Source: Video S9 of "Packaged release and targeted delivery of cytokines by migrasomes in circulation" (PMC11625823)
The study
The authors study migrasomes, large vesicles (about 2 µm across) that form on the retraction fibres trailing behind migrating cells and contain smaller vesicles. They ask how these organelles relate to the handling of the cytokines TNF-α and IL-6, using mouse monocytes, the THP-1 line and mouse L929 fibroblast-line cells.

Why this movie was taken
It looks at migrasomes after separation from their cells. Migrasomes were purified from L929 cells stably expressing TNF-α-GFP, stained with WGA (a lectin that binds sugars on membranes) and kept in PBS with 3 mM calcium chloride; calcium is known to be needed for cytokine exocytosis. Three panels show the same field: TNF-α-GFP alone (labelled TNF-a, shown in yellow), WGA alone (cyan) and the merge. There is no untreated or calcium-free comparison in the movie. One frame every 30 s, with a printed clock from 00:00 to 46:00 (min:s). Scale bar 2 µm.

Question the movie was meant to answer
What, if anything, happens over time to the amount and position of TNF-α-GFP in a migrasome no longer attached to a cell?

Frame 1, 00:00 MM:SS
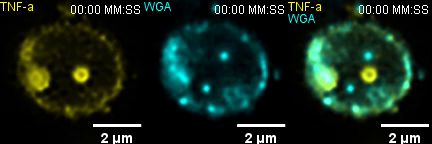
A migrasome is a membrane-bound organelle that a migrating cell leaves on its retraction fibres, with smaller vesicles enclosed inside. TNF-α is made as a membrane-spanning protein, so TNF-α-GFP should mark the membranes that carry it, and protease cleavage can later free the soluble cytokine. In secretory cells, calcium triggers vesicles to fuse with the surface membrane. This purified migrasome has no cell to supply new cargo, so the movie asks whether it can still move or release TNF-α with calcium in the bath.

At the start, the migrasome is rounded and appears intact, about 4 µm across, larger than the typical 2 µm. It holds TNF-α in three places: thinly along its limiting membrane, in a large body against one side that also carries WGA, and in a free-looking internal vesicle about 0.7 µm wide. That vesicle's bright rim and dimmer centre fit TNF-α in its membrane. It shows little WGA, either because the lectin cannot reach it or because its membrane has few of the sugars WGA binds. Two small internal WGA-positive puncta lack obvious TNF-α, so the vesicles differ in content.

Fusion should move TNF-α from a vesicle to the limiting membrane; bleaching would dim every pool, and drift out of focus could mimic loss.

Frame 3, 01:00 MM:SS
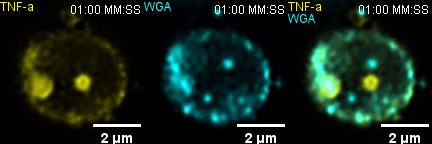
The migrasome keeps its TNF-α in the same three places during this first minute in calcium, with no visible fusion or release. The internal vesicle remains whole and separate from the limiting membrane. Its dim centre fills in slightly, but a small change in focal plane would do the same, so this is not evidence that TNF-α has entered the lumen.

The internal vesicle and the two WGA-positive puncta hold their spacing to within roughly 0.1 µm as the whole migrasome shifts. A vesicle this size in watery fluid should diffuse across the organelle within seconds, so my earlier "free-looking" was misleading: it is probably tethered, held by a dense interior, or attached to membrane above or below this plane. That matters because a vesicle held away from the limiting membrane cannot dock there.

WGA along the limiting membrane looks more beaded and the internal WGA-positive mesh breaks up into spots, either from membrane rearranging or from the change in focus.

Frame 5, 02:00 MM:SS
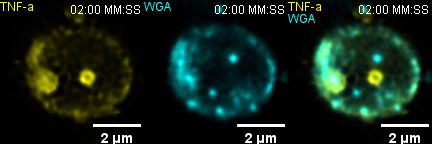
The migrasome still holds TNF-α in the same three pools after two minutes, with no visible fusion or loss. In secretory cells, docked and primed vesicles fuse within milliseconds to seconds of a rise in internal calcium. Here the calcium is outside, and an intact limiting membrane may be keeping it from the vesicles; alternatively, they may not be primed. The movie does not show the internal calcium level.

The whole organelle shifts by about 0.3 µm, and the internal vesicle, both WGA-positive puncta and the large TNF-α body move together, keeping their spacing to within about 0.1 µm. This strengthens the idea that the contents are held in place rather than floating.

The vesicle's centre is dim again and WGA along the limiting membrane is more continuous, so the earlier filling-in and beading were probably focus changes rather than TNF-α entering the lumen or membrane breaking up. A dark round gap beside the large body is too brief to call a vacuole.

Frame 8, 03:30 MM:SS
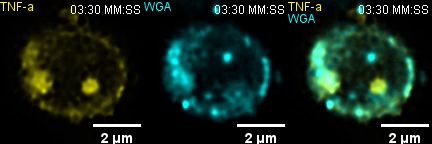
The internal TNF-α vesicle has shifted its position within the migrasome, the first movement of one pool relative to the others. It keeps its place until 02:30, steps about 0.4 µm by 03:00, then moves roughly 0.1 µm further. The upper WGA-positive punctum does not follow, so this is not drift of the whole organelle. This corrects my earlier view that the contents move as one held unit.

The vesicle moves away from the large TNF-α body, toward the internal WGA-positive mesh near the limiting membrane, but remains separate from that membrane. With no cell or added ATP, the likeliest cause is passive: a tether loosening or the dense interior giving way. Its movement is still far slower than free diffusion, so it remains restrained.

The step itself costs the vesicle no TNF-α. At 03:30, however, its rim and dim centre merge into a disc holding about 14% less signal, while TNF-α in the WGA-rich band along the limiting membrane is steady, so bleaching is not the reason. As the lower WGA-positive punctum fades too, a changed height relative to focus could explain this, but so could the first loss of TNF-α from the vesicle.

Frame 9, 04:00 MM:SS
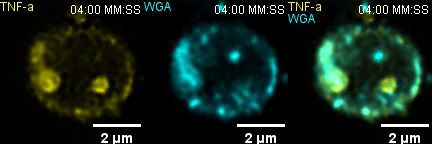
The smaller TNF-α vesicle is losing signal faster than the rest of the migrasome. It holds about 72% of its starting TNF-α, down from about 86% half a minute ago, whereas the WGA-rich band along the limiting membrane keeps all of its TNF-α and the large body about 90%. Bleaching should dim these alike, so the vesicle is either giving up TNF-α or moving partly out of the plane. The limiting membrane gains no clear TNF-α, so delivery there is not shown. The vesicle has moved only about 0.1 µm within the migrasome, so its earlier step has slowed, and its uneven bright rim has returned.

The large TNF-α body now resolves into two parts: a rounded compartment about 0.9 µm wide, with a TNF-α-bright edge and dimmer centre, and a WGA-rich band running beside it. I treated this as one body earlier; it is probably a second large TNF-α vesicle pressed against WGA-rich membrane. Lying beside the limiting membrane does not show that it is docked there. The lower internal WGA-positive punctum fades further, probably by leaving the focal plane.

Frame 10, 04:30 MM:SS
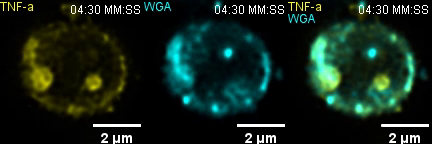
The smaller TNF-α vesicle goes on dimming, to about two thirds of its starting TNF-α, while the WGA-rich band keeps all of its TNF-α and the large compartment about 90%. The loss is therefore particular to this vesicle rather than bleaching of the whole migrasome. The organelle shifts as a whole by about 0.3 µm, and the vesicle, the upper WGA-positive punctum and the WGA-rich spots on the limiting membrane travel together, their spacing changing by no more than about 0.1 µm. The vesicle's step has ended: it seems to have settled under a new restraint beside the internal WGA-positive mesh, though contact cannot be shown in one plane.

The vesicle still appears round, with TNF-α around a dimmer centre, so it has not burst, and no TNF-α gathers on the limiting membrane beside it. The larger compartment keeps its rounded outline, supporting its reading as a second vesicle. WGA overlaps its side nearest the limiting membrane, while its inward edge is richer in TNF-α. That fits close apposition, or WGA-rich membrane lying above or below it, but does not show that the membranes have joined.

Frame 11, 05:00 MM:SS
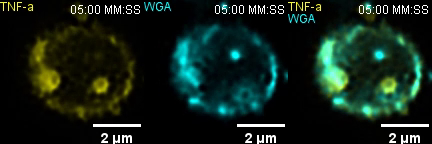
The smaller vesicle keeps its shape while its TNF-α continues to fall, to about 63% of the start. A nearly complete TNF-α rim around a dim centre shows that it is still a membrane-bound body. A small leak, cleavage of TNF-α, or a vesicle rising out of the plane could all dim it without collapse. The whole organelle shifts another 0.3 µm or so, and the vesicle and the upper WGA-positive punctum move with it to within about 0.1 µm, so the vesicle remains restrained.

The lower internal WGA-positive punctum, fading since 03:30, is now lost in the background. It has probably left the focal plane. Part of the WGA-positive mesh beside the vesicle resolves into a small ring, offset by roughly 0.3 µm, so the mesh may include a separate WGA-rich vesicle rather than only loose membrane.

In the larger TNF-α compartment, the dim centre narrows to an off-centre pocket beneath its inward edge, while a WGA-rich band crosses the rest. This could be two compartments pressed together or WGA-rich membrane overlapping one vesicle; a slight focus change could reveal either, so it does not establish membrane mixing.

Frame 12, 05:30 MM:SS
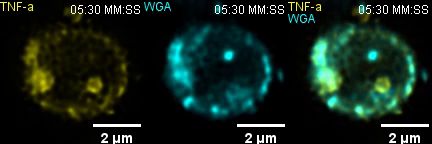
The smaller vesicle has lost nearly half of its TNF-α in two and a half minutes, and the limiting membrane beside it shows no matching gain. It keeps a dim centre, but its rim is fainter, thinner and slightly angular. The WGA-rich band still holds all its starting TNF-α and the large compartment about 84%, so bleaching cannot account for the vesicle. A change of height could contribute, but a fall this steady with the outline kept also fits TNF-α leaving the vesicle. The vesicle, the upper WGA-positive punctum and spots on the limiting membrane share another shift of roughly 0.25 µm, so it remains restrained.

A thin TNF-α-positive arc now curves around a dark space between the vesicle and the limiting membrane, close to where the small WGA ring lay. This may be the edge of a neighbouring compartment, which would mean the WGA-rich mesh also carries some TNF-α. It could instead be a fold of membrane, and it does not show a connection between vesicle and limiting membrane.

The larger TNF-α compartment loses its round outline and looks patchier. As the WGA ring also blurs into haze, a change in focal plane is likelier here than collapse.

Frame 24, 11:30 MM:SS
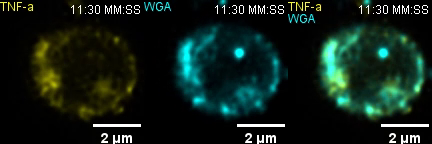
The smaller vesicle goes on losing TNF-α while it is still a sharp ring, and only then stops being a distinct body. At 06:30 its rim is complete and its outline unchanged, yet it holds about half its starting TNF-α. The ring is still traceable at 08:30 with about 40%, and gives way by 09:30 to a weak haze over the WGA-rich mesh. The WGA-rich band loses only about 6% of its TNF-α by 11:30, so bleaching cannot explain this, and a ring in focus at half strength is hard to explain by a change of height alone. TNF-α leaving the vesicle is now the likelier cause, but its route is not seen: neither the mesh nor the limiting membrane beside it gains TNF-α. WGA over the mesh and at the vesicle's site rises, as expected if the lectin reached more membrane there, or if the mesh came into focus.

The large compartment regains a ring at 06:30, so its patchiness at 05:30 was not collapse, but it blurs again from about 08:30 and falls to about 65% of its starting TNF-α. The WGA lying over it falls by less.

On the limiting membrane opposite the large compartment, TNF-α and WGA fade together, which points to membrane leaving the plane rather than TNF-α release. The upper WGA-positive punctum stays sharp and grows brighter.

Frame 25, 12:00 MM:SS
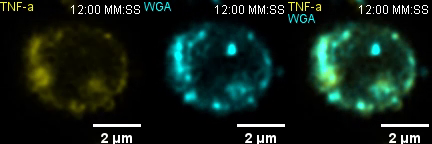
The migrasome keeps the same TNF-α arrangement over these 30 s, with no visible fusion or release. The organelle shifts as a whole by about 0.35 µm, and the upper WGA-positive punctum, the large TNF-α compartment and the spots on the limiting membrane all keep their spacing to within roughly 0.1 µm, so the contents remain restrained.

The smaller vesicle does not recover its ring. Its TNF-α remains a weak haze that travels with the WGA-rich mesh but lies mostly on the mesh's inward side, while WGA is stronger at its flank. Full merger should have mixed the two labels more evenly, so this slightly favours a separate vesicle lying out of focus, though partial mixing remains possible.

The large compartment's TNF-α looks more compact and blurred, within its usual focus-related variation. The limiting membrane gains no TNF-α. The upper punctum looks elongated, probably because it moved during the scan; one frame cannot show that it changed shape or divided.

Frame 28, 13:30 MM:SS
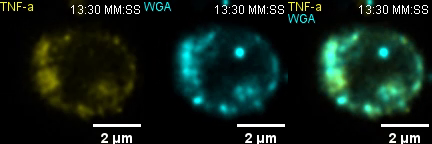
The migrasome has become less round. The side nearest the upper WGA-positive punctum has moved in by roughly 0.2 µm since the start, leaving the punctum just under 1 µm from the limiting membrane instead of about 1.4 µm. On the same side a beaded WGA-positive strand has become a continuous bar carrying little TNF-α. Loss of volume, a fold of membrane or settling on the glass could each do this. Opposite the large compartment the limiting membrane has lost about a third of both TNF-α and WGA, so part of it has probably tilted or moved out of the plane; this is not evidence of TNF-α release.

Over these 90 s the organelle shifts as a whole by roughly 0.35 µm, and the upper punctum, the large TNF-α compartment and the spots on the limiting membrane stay within about 0.1 µm of their relative positions, so the contents are still restrained. The punctum is round again by 13:00, ruling against division and a lasting shape change.

The smaller vesicle's ring has now been missing for about four minutes. Its TNF-α haze overlaps the WGA-rich mesh somewhat more at 13:30, which weakens the slight case for a separate, out-of-focus vesicle. The large compartment's TNF-α stretches along its inward side at 13:00, then broadens again with no net loss. The limiting membrane gains no TNF-α.

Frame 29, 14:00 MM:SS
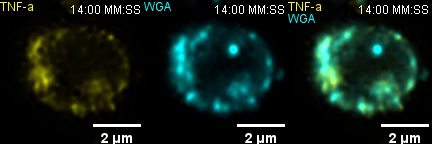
The migrasome keeps TNF-α in the same membrane pools, with no visible fusion or release. Another whole-organelle shift of about 0.3 µm carries the upper WGA-positive punctum, the WGA-rich mesh and the limiting-membrane spots together, so the contents remain restrained.

TNF-α in the large compartment, a broad patch at 13:30, now separates into a bright inward strand and a weaker outer one, about 0.35 µm apart. These could be opposite edges of a flattened or obliquely cut compartment, or separate membranes. WGA spots along the limiting membrane sharpen too, so better focus explains this more readily than division.

The smaller vesicle's ring stays absent despite the sharper view. Its TNF-α still overlaps the mesh, leaving merger possible, though the vesicle could sit at another height.

The faint WGA-positive structure just outside the limiting membrane, without evident TNF-α, has been there since 00:00 and keeps its place. It is probably an attached vesicle, a membrane fragment or a remnant of retraction fibre, and not newly released TNF-α cargo.

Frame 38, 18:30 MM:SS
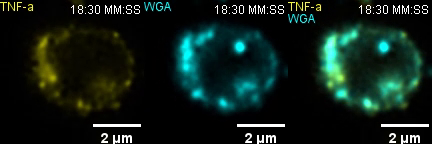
The migrasome loses TNF-α slowly over these four and a half minutes, with no abrupt step that would mark a single fusion event. The large compartment changes form more than amount: its TNF-α is a broad patch at 16:00, then by 17:00-18:30 a compact inward spot and a weaker outer one, yet its total falls by only about a tenth. The adjoining WGA-rich band keeps its shape and loses about 6% of its TNF-α. The compartment may be flattening or tilting within the plane; gradual transfer into neighbouring membrane is possible, but the limiting membrane elsewhere gains no TNF-α.

The smaller vesicle's TNF-α haze also weakens, while the WGA-rich mesh beneath it persists and the upper WGA-positive punctum stays bright and sharp. Whole-organelle defocus therefore explains the loss poorly. As the large compartment and the band now fade by fairly similar small fractions, bleaching can account for much of this interval, and slow release cannot be separated from it without a control.

The external WGA-positive structure keeps its place beside the migrasome, supporting attachment.

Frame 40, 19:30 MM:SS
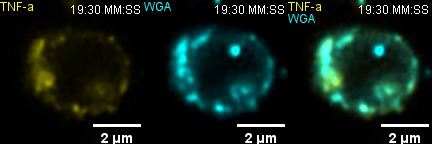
The large TNF-α compartment broadens again, so its compact form was a passing change of shape or view. Its inward spot stays tight at 19:00, then by 19:30 TNF-α fills a patch about 0.8 µm across in the same place beside the WGA-rich band, with the same total as a minute earlier. A compartment that had emptied into the limiting membrane would not be expected to refill without a cell to supply cargo, so a tilted or uneven compartment passing through the focal plane explains this better. There is no sign of net transfer or release there over this minute, although the slow overall dimming still stands.

The contents remain restrained: the upper WGA-positive punctum and the limiting-membrane spots share a shift of about 0.25 µm. The WGA-rich mesh opens into a curved outline around a darker pocket, next to a bright spot, again suggesting closely packed membrane compartments. TNF-α over it remains a broad haze without a distinct rim, so merger and overlap are still unresolved. The limiting membrane shows no clear gain of TNF-α.

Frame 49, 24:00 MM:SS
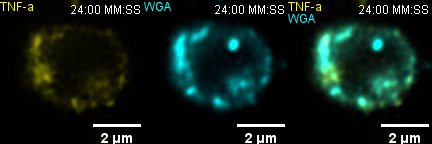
The migrasome continues to lose TNF-α gradually over these four and a half minutes, with no abrupt step or burst at the surface that would mark a fusion event. The large compartment dims by about a tenth but stays in place beside the WGA-rich band. Its TNF-α alternates between a patch and paired strands, clearest at 22:00, as expected of an uneven or folded compartment sampled at slightly different heights.

TNF-α along the limiting membrane remains thin and beaded and falls by about the same fraction, while WGA in the migrasome as a whole holds steady. Similar fractional loss from separate pools is what bleaching would give. Slow release from all of them at one rate could look the same, but there is no sign of TNF-α passing from the compartment to the limiting membrane.

The WGA-rich mesh loses the curved outline and dark pocket by 23:30 and keeps changing shape, so it is not clear that the pocket is a lasting compartment. Weak TNF-α still overlaps the mesh. The upper WGA-positive punctum stays bright without gaining evident TNF-α, which argues against general mixing of the internal membranes.

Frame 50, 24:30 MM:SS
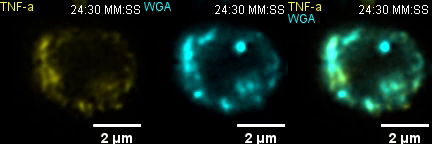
The migrasome keeps TNF-α in the same membrane pools over these 30 s, with no visible fusion or release. The upper WGA-positive punctum and the WGA-rich spots along the limiting membrane share a whole-organelle shift of about 0.3 µm, so the contents remain restrained.

In the large compartment, the TNF-α patch resolves again into two strands about 0.35 µm apart, which fork from the end of the WGA-rich band. The same pairing and spacing have returned repeatedly, so a lasting folded or flattened compartment viewed at varying height fits better than division. The fork makes continuity with the band possible, but touching membranes would look the same at this resolution.

The WGA-rich mesh again curves around a small darker pocket, so the pocket may be a real space that goes in and out of focus. TNF-α there remains a haze, and the limiting membrane gains none clearly.

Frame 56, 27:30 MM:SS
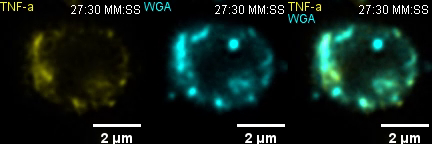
The migrasome keeps its TNF-α in the same membrane pools over these three minutes, with no visible fusion or release. The upper WGA-positive punctum and the spots on the limiting membrane share a net drift of about 0.3 µm, so the contents remain restrained.

TNF-α in the large compartment passes from paired strands to a patch at 25:00, an arch at 26:00, then a bright inward strand with a weaker outer one. The arch joins the two strands at one end, which supports opposite sides of one folded or flattened compartment rather than separate vesicles. Any further dimming is no larger than this fluctuation, and the limiting membrane shows no lasting gain of TNF-α.

A small WGA-positive speck appears just outside the limiting membrane, barely detectable at 27:00 and clear at 27:30. It carries no evident TNF-α, and the nearest WGA-rich spots remain in place. It is probably a loose vesicle or membrane fragment drifting into the plane; shedding from the migrasome was not seen.

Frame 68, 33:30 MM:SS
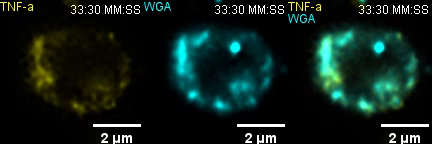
The migrasome still holds TNF-α in a ring-like internal compartment after more than half an hour in calcium, with no visible fusion or burst. In the large compartment, the two TNF-α strands form an arch at 29:30. By 32:30 they join at both ends in a ring about 0.6-0.7 µm across around a dim centre, then look like strands again at 33:30. This strengthens the view that they are opposite sides of one vesicle-like compartment, and makes collapse into the limiting membrane unlikely, although a single slice cannot show that it is sealed. The ring is narrower than the 0.9 µm outline at 04:00, but an off-centre slice could look the same as shrinkage.

The compartment's TNF-α is about half its starting level and hardly changes over these six minutes. The limiting membrane gains none, so bleaching and slow loss remain inseparable. The WGA-rich mesh shows a ring around its pocket at 28:30, then blurs, while its TNF-α stays a haze.

The external WGA-positive speck is gone by 28:00, supporting a loose fragment passing through the plane.

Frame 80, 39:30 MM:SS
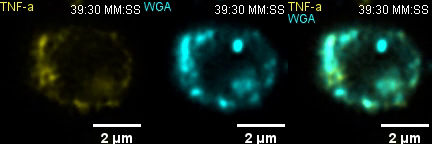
The migrasome still keeps TNF-α in the same membrane pools nearly 40 minutes into calcium, with no visible fusion or burst. The large compartment's TNF-α passes from strands to a patch at 36:30, surrounds a dim centre at 38:30, splits into strands at 39:00 and arches around the centre again at 39:30. This recurring outline, in the same place beside the WGA-rich band, supports one lasting compartment that has not collapsed into the limiting membrane. It has nevertheless lost more than half of its starting TNF-α, so keeping its outline does not mean keeping its cargo.

The WGA-rich mesh also forms a small ring around its pocket at 38:30 and fills in by 39:30. Its repeated return makes a persistent WGA-rich vesicle likelier than loose membrane. TNF-α there remains a broad haze that does not clearly trace the ring, so it gives no positive support for merger with the former TNF-α vesicle, though weak signal could hide a thin rim.

The limiting membrane gains no clear TNF-α, and the upper WGA-positive punctum remains bright and without evident TNF-α. Further dimming in this interval is slight, gradual and similar in the different pools, compatible with bleaching or slow loss.

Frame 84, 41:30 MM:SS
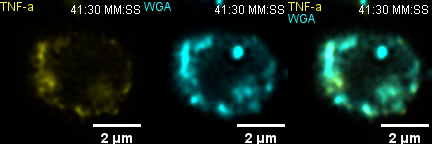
The migrasome keeps TNF-α in the same membrane pools more than 41 minutes into calcium, with no visible fusion or release. The upper WGA-positive punctum and a limiting-membrane spot share a drift of about 0.3 µm, so the contents remain restrained.

In the large compartment, TNF-α enters another strand phase: a bright inward strand and a weaker outer patch flank a dim pocket at 41:00 and remain distinguishable at 41:30. This familiar arrangement fits the same folded or flattened compartment, not a new division.

The WGA-rich mesh resolves into two spots about 0.45 µm apart at 40:00 and 41:00, blurring between and afterward. They could be opposite edges of the ring seen at 38:30, supporting a small WGA-rich vesicle, but two adjoining vesicles would look similar. TNF-α there remains a haze that does not follow the spots, so merger is still unresolved. The limiting membrane gains no clear TNF-α, and any overall dimming is within frame-to-frame variation.

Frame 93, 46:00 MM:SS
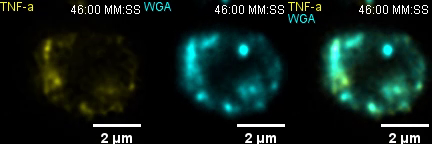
The migrasome ends the movie with about half of its starting TNF-α signal in this plane, while its total WGA is unchanged. No fusion or burst is visible in this last interval. The large compartment cycles through the same arch, patch and paired strands beside the WGA-rich band, with somewhat under half of its starting TNF-α, while the band keeps about two thirds. The contents share a drift of about 0.25 µm, so they remain restrained.

The smaller vesicle never regains its ring in more than 36 minutes, although neighbouring structures repeatedly return to focus. Its change is therefore lasting: loss of its TNF-α, merger with nearby membrane, or a permanent move out of the plane. Fusion above or below this plane is not excluded.

The loss came in two phases. Up to about 15 minutes it was uneven, with the small vesicle losing most, the large compartment about 40% and the band less than a tenth, which bleaching alone does not give. After that the pools fell by a similar quarter to a third, as bleaching or one shared slow loss would do. Protease shedding could also go unseen if GFP sits on the part left in the membrane. Without a calcium-free control, the movie cannot show calcium-driven release.

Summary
A migrasome is left behind by a migrating cell, with vesicles enclosed by its limiting membrane. With no cell to resupply it, this one can only keep, rearrange, degrade or lose its TNF-α-GFP. At 00:00 TNF-α lies thinly along the limiting membrane, in a large compartment against one side, and in a ring-shaped internal vesicle. WGA marks the limiting membrane and other internal membranes. The small vesicle steps about 0.4 µm towards a WGA-rich mesh between 02:30 and 03:00 without losing TNF-α. It then dims to about half by 05:30-06:30 while still a ring, and the ring gives way to haze between 08:30 and 09:30 and never returns. A small WGA-positive punctum nearby also fades out by 05:00. The large compartment falls to about 62% of its TNF-α by 15:30 and to just under half at 46:00. Total TNF-α in the plane halves by 46:00, while total WGA is unchanged. No burst, docking or vesicle fusion is visible, though the 30 s interval and single plane could miss them.

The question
The movie answers this partly. TNF-α-GFP clearly falls without a cell attached, and up to about 15 minutes it falls unevenly: the small vesicle loses most, the large compartment nearly 40%, and the neighbouring WGA-rich band only about 7%. Bleaching alone would not do that. Loss of TNF-α from particular vesicles is the likelier reading, though movement out of the plane could contribute. After 15 minutes the pools fall by a similar quarter to a third, which fits bleaching or a shared slow loss. Limiting-membrane TNF-α never clearly rises. In migrasomes still made by living L929 cells, vesicle fusion delivers the vesicle SNARE VAMP2 to the limiting membrane (PMC11291916), and migrasomes may also leak or rupture (PMC9786993); neither route is seen here, although rapid release might leave no trace. Calcium dependence is not tested. Calcium-free and fixed migrasomes under identical illumination, imaged as stacks with TNF-α measured in the bath, would separate these explanations.

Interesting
1. The small vesicle begins to dim only after it has stepped towards the mesh, and it keeps its outline while losing half its TNF-α. A small pore, cleavage inside the vesicle or quenching of GFP could each do this; neither the mesh nor the membrane beside it gains TNF-α, while WGA at the site rises. I am fairly confident of the order and the vesicle-specific dimming, not of the mechanism. A pH-sensitive tag and fast stacks would test it.

2. Apart from that step, the internal vesicles barely wander, although bodies this small should diffuse across watery fluid within seconds, and they stay chemically distinct: the upper WGA-positive punctum ends without evident TNF-α. A dense interior, tethers or membrane contacts could hold them. I am fairly sure of the restraint, not its cause. Particle tracking, electron tomography and actin disruption would test it.

3. The migrasome becomes less round: the side nearest the upper punctum moves in by about 0.2 µm, mostly by 17:00, and the gap between punctum and membrane shrinks from about 1.4 to 0.7 µm by 24:00. A WGA-rich bar with little TNF-α becomes continuous there by 12:00-13:30 and persists to 46:00, and the outline loses about a tenth of its area. Volume loss, membrane folding or settling on the glass could explain this. I have moderate confidence in the change and low confidence in its cause. Volumetric imaging at controlled osmolarity, with a membrane dye, would test it.

